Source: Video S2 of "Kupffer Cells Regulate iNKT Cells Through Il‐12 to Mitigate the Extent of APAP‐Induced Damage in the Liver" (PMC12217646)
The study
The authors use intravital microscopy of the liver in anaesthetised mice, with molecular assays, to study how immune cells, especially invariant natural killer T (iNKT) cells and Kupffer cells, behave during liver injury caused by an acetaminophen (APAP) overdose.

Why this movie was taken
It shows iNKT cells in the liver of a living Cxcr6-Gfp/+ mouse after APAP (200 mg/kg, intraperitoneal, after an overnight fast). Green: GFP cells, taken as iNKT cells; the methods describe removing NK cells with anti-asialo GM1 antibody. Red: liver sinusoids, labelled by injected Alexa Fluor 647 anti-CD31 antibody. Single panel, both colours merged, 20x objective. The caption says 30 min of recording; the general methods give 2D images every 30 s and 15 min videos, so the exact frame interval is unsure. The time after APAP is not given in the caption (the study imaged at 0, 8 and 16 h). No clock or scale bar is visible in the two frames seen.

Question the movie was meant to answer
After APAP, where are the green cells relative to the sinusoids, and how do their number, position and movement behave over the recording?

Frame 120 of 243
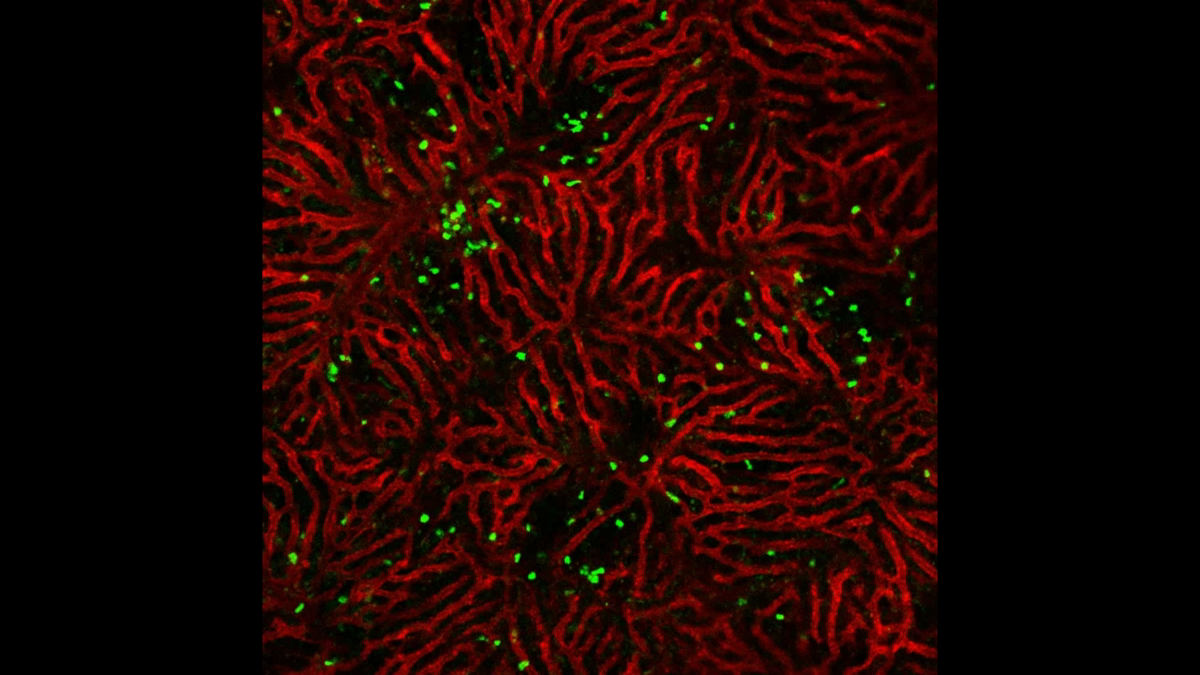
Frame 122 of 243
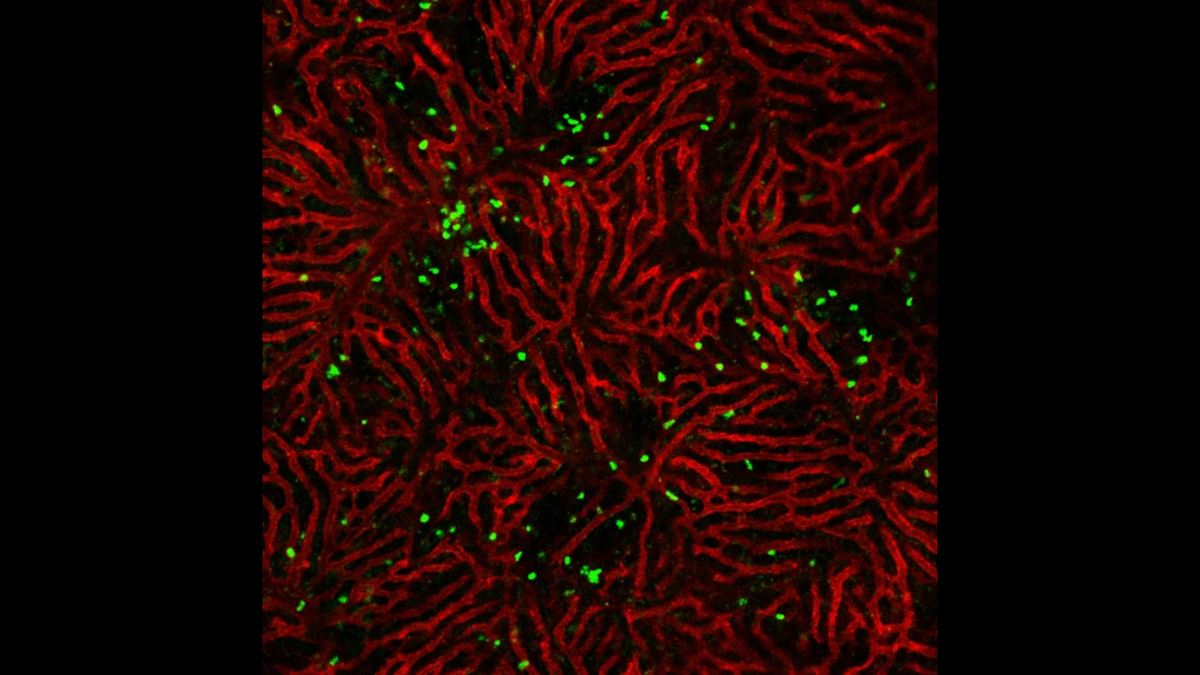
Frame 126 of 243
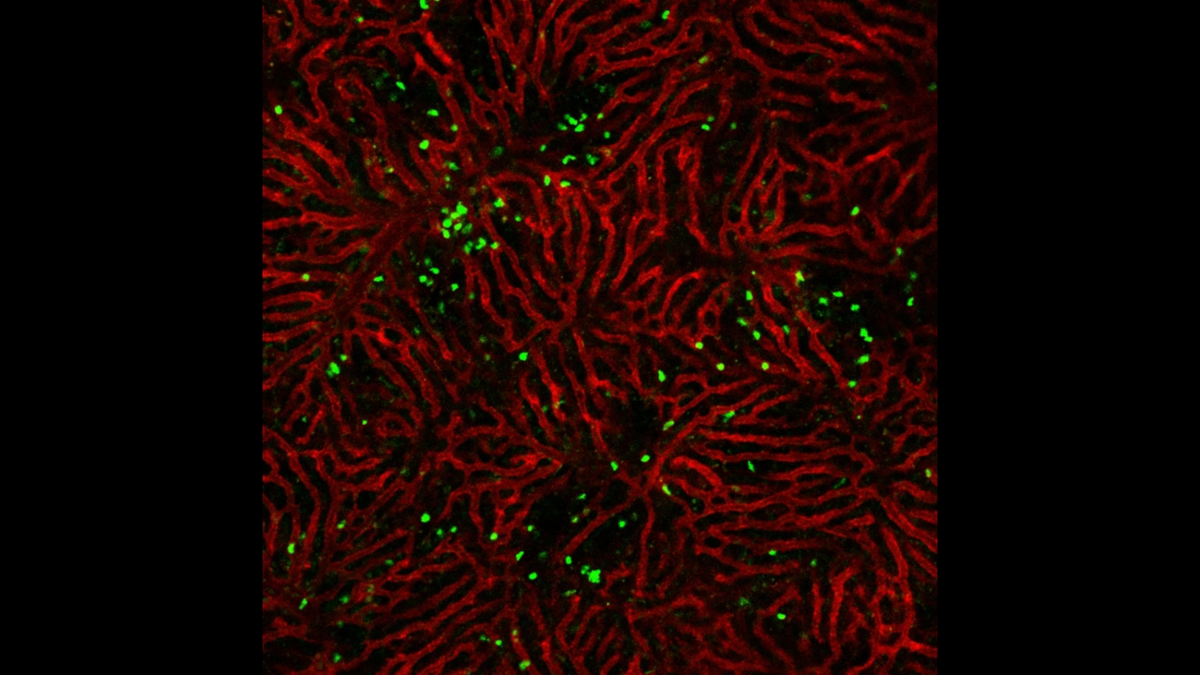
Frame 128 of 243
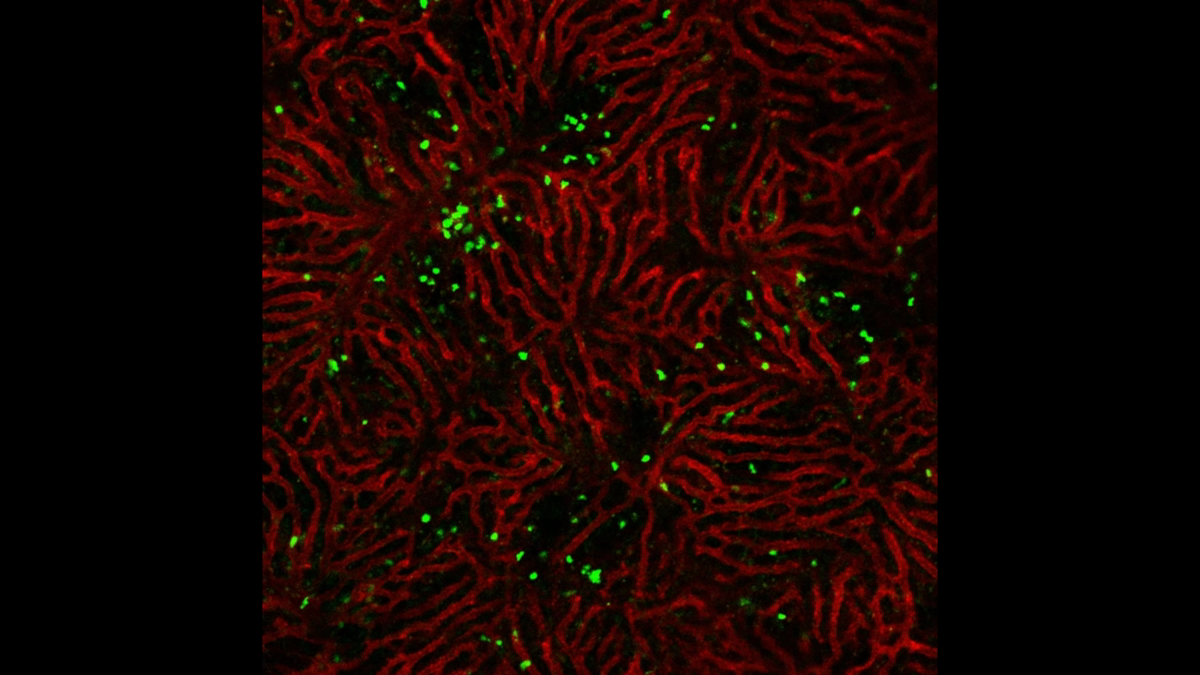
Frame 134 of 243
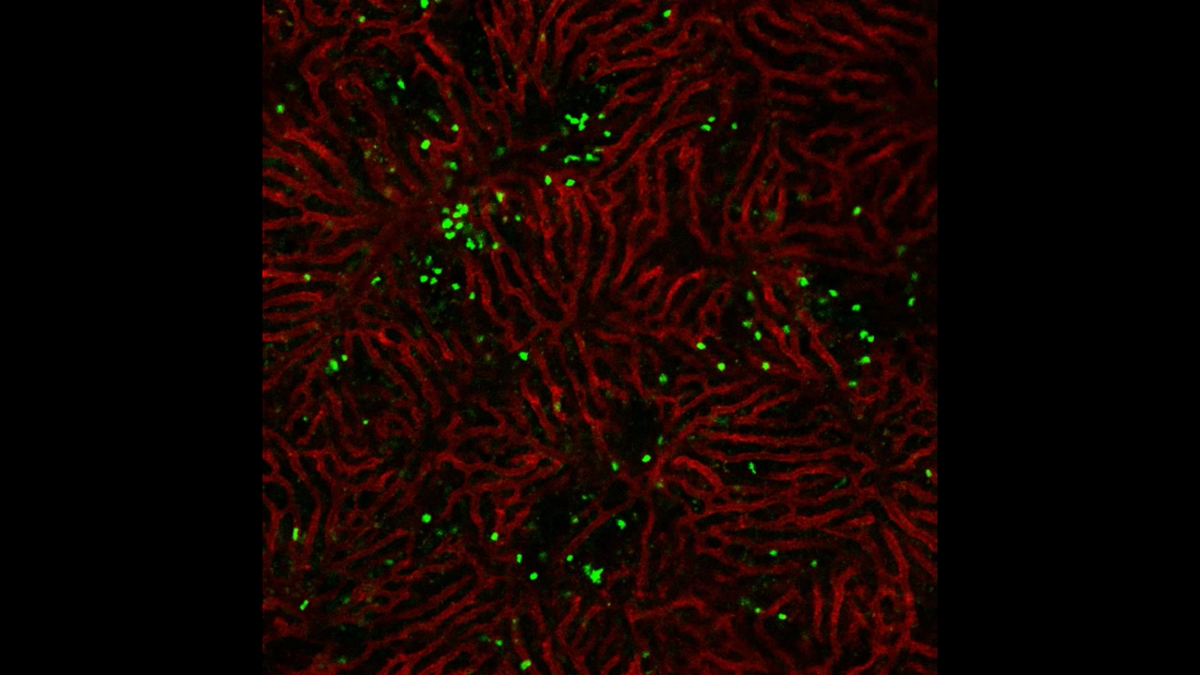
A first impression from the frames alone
One GFP cell shuttles along the same short stretch of sinusoid with a nearly regular period. Seen: the cell is at the hub end at about 128-146, out at 154-182, back at 193-203, out at 210-235 and back at 238-242. That gives two full out-and-back trips of roughly 12-13 min at the stated 30 s per distinct image. It is rod-shaped on the runs and compact or irregular at the hub end, while compact cells beside the hub hold still. Established: iNKT cells patrol sinusoids and can reverse. Inference: repeated turning at the same point suggests confinement by a blocked or narrowed vessel, an adhesive boundary, an antigen-presenting cell at the hub, or an internal polarity oscillator. It does not look like a random walk or steady chemotaxis.

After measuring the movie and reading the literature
Liver immune cell paces one vessel stretch
In an acetaminophen-injured mouse liver, one fluorescent immune cell crawled out and back along the same short stretch of small vessel twice in half an hour, so it stayed near one place without being still; a regular beat or a special cause could not be shown.

What could not be tested comes first. Video S2 is a single plane with no Kupffer or plasma label, so why this cell turns is open, and two cycles cannot establish a rhythm.

What is seen is firm, but it is one cell. Of 133 long tracks, 8 or 9 range widely and one of these makes three or more large turns on one line. The movie holds 62 distinct images, each doubled, about 30 s apart. After correction of drift against CD31, the kymograph is one unbroken zigzag: inbound at the start, at the hub until about 6.5 min, far at 12 min, a pause, hub at 19 min, far at 25.5 min, nearly back at the end. Focus, drift and neighbours do not move with it. In 15-min windows it travels a median 66 px but ends only 4.7 px from where it began.

The first reader's stronger words do not hold. The far turns differ by 4.6 px and a pause interrupts the first cycle. Persistent walkers with a reflecting hub often make four large turns; turns this even came in about 1% at most, under tolerances chosen afterwards and for a selected cell. A random walk is thus neither shown nor excluded.

Turning back is not special to this cell. In S2, 4 of 9 mobile tracks turn at least once. In untreated liver 16 of 57 turn at least once, 4 at least twice, and by eye one clearly repeats the same line. Against an easy comparison, no mobile S2 track reverses by 12 px within a 10-min window (0 of 11), because S2 cells are slower. So the behaviour is not specific to acetaminophen, and its relative frequency is unknown.

A Kupffer cell could be the rail: in S4 one GFP cell slides along a Kupffer cell and returns. But in Fig. 4B tracks stay short after Kupffer depletion, so Kupffer cells are not needed for confinement in general. A block is possible, as two fixed puncta lie beyond the far turn, yet CD31 is continuous.

The simplest account is two-way patrolling in a narrow track. The nearest paper opened, a review, already describes crawling without directional bias and U-turns of iNKT cells; repeated turning on one segment after acetaminophen is the small addition. The useful point is about the plots: start-aligned tracks in Figs 2, 4 and 5 would show this cell as hardly moving. That is demonstrated for one cell only; the median track here ranges just 6 px, so most cells really are nearly still.

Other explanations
1. Pacing along an unlabelled Kupffer cell: 0.17. For: in S4 a GFP cell goes from y=82 to 164 and back to 80 along a Kupffer cell; a second changes position on another Kupffer cell, though protrusions may explain part of that. Against: no Kupffer label in S2; one complete S4 trip only; in Fig. 4B tracks at 16 h remain confined after clodronate depletion, so Kupffer cells are not needed for confinement in general.
2. Block or narrowing at the far end: 0.08. For: leading tip reaches about 37 and 42 px, short of two fixed faint puncta at 47 px and a junction near 52 px. Against: far turns differ by 4.6 px, pause at 24 px, no CD31 gap. Flow untested.
3. Internal oscillator of fixed period: 0.04. For: runs of 5.5, 7.0, 6.5 min. Against: two cycles, an intervening pause, irregular other cells.
4. Several cells crossing the plane, or tissue/focus motion: 0.03. Against: continuous trace, static neighbours, no correlation with focus or drift. A swap is conceivable only while the cell is dim at the hub (about 130-148).
5. Injury-border or antigen-presenting-cell cue at the hub: 0.03. U-turns at a burn border are published; no such border or cell is labelled here.
A non-iNKT CXCR6+ cell is possible and would not change the motion.

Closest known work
PMC7527534 (opened), nearest: review stating that CXCR6-GFP iNKT cells crawl along sinusoids without directional bias, make U-turns at a burn-lesion border, and 'pirouette' after stroke. Same: two-way sinusoidal crawling and turning. Left as new: repeated turning on the same short segment after APAP, in one cell.
PMC7797696 (opened): random patrol in normal liver and limited trajectories in steatohepatitis. Same: confinement with injury. Differs: no repeated out-and-back trips in the passages read.
PMC1073691 (Geissmann 2005): tried, not available; known only through the review.
PMC2276041 (not opened, abstract): rapid directional oscillations of T cells in 3D matrix. Differs: in vitro.
PMC9090490 (not opened, abstract): T cell shape oscillations. Differs: shape, not position.
Six searches were made; absence of a match is weak evidence.

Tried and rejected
Loop or splice: rejected, only doubled frames. Focus or drift: rejected. Several cells through the plane: unlikely. Fixed period: not testable with two cycles; simulation only suggestive. APAP-specific: not supported, since untreated S1 has a cell that does it. CD31 gap at the far turn: none. Common rhythm with the x720 cell: correlation -0.49 over two slow cycles has little power, and other cells are out of step.
Results against my own reading: 0 of 11 mobile S2 10-min windows show a 12 px reversal; only 1 of the 4 twice-turning S1 tracks clearly repeats one line; Kupffer depletion leaves tracks short; far turns differ by 4.6 px. Mobile count is 8 or 9 depending on the drift correction.
Limits: automatic tracks were not all checked by eye; S1 images are about 4.8 s apart and cover 10 min.

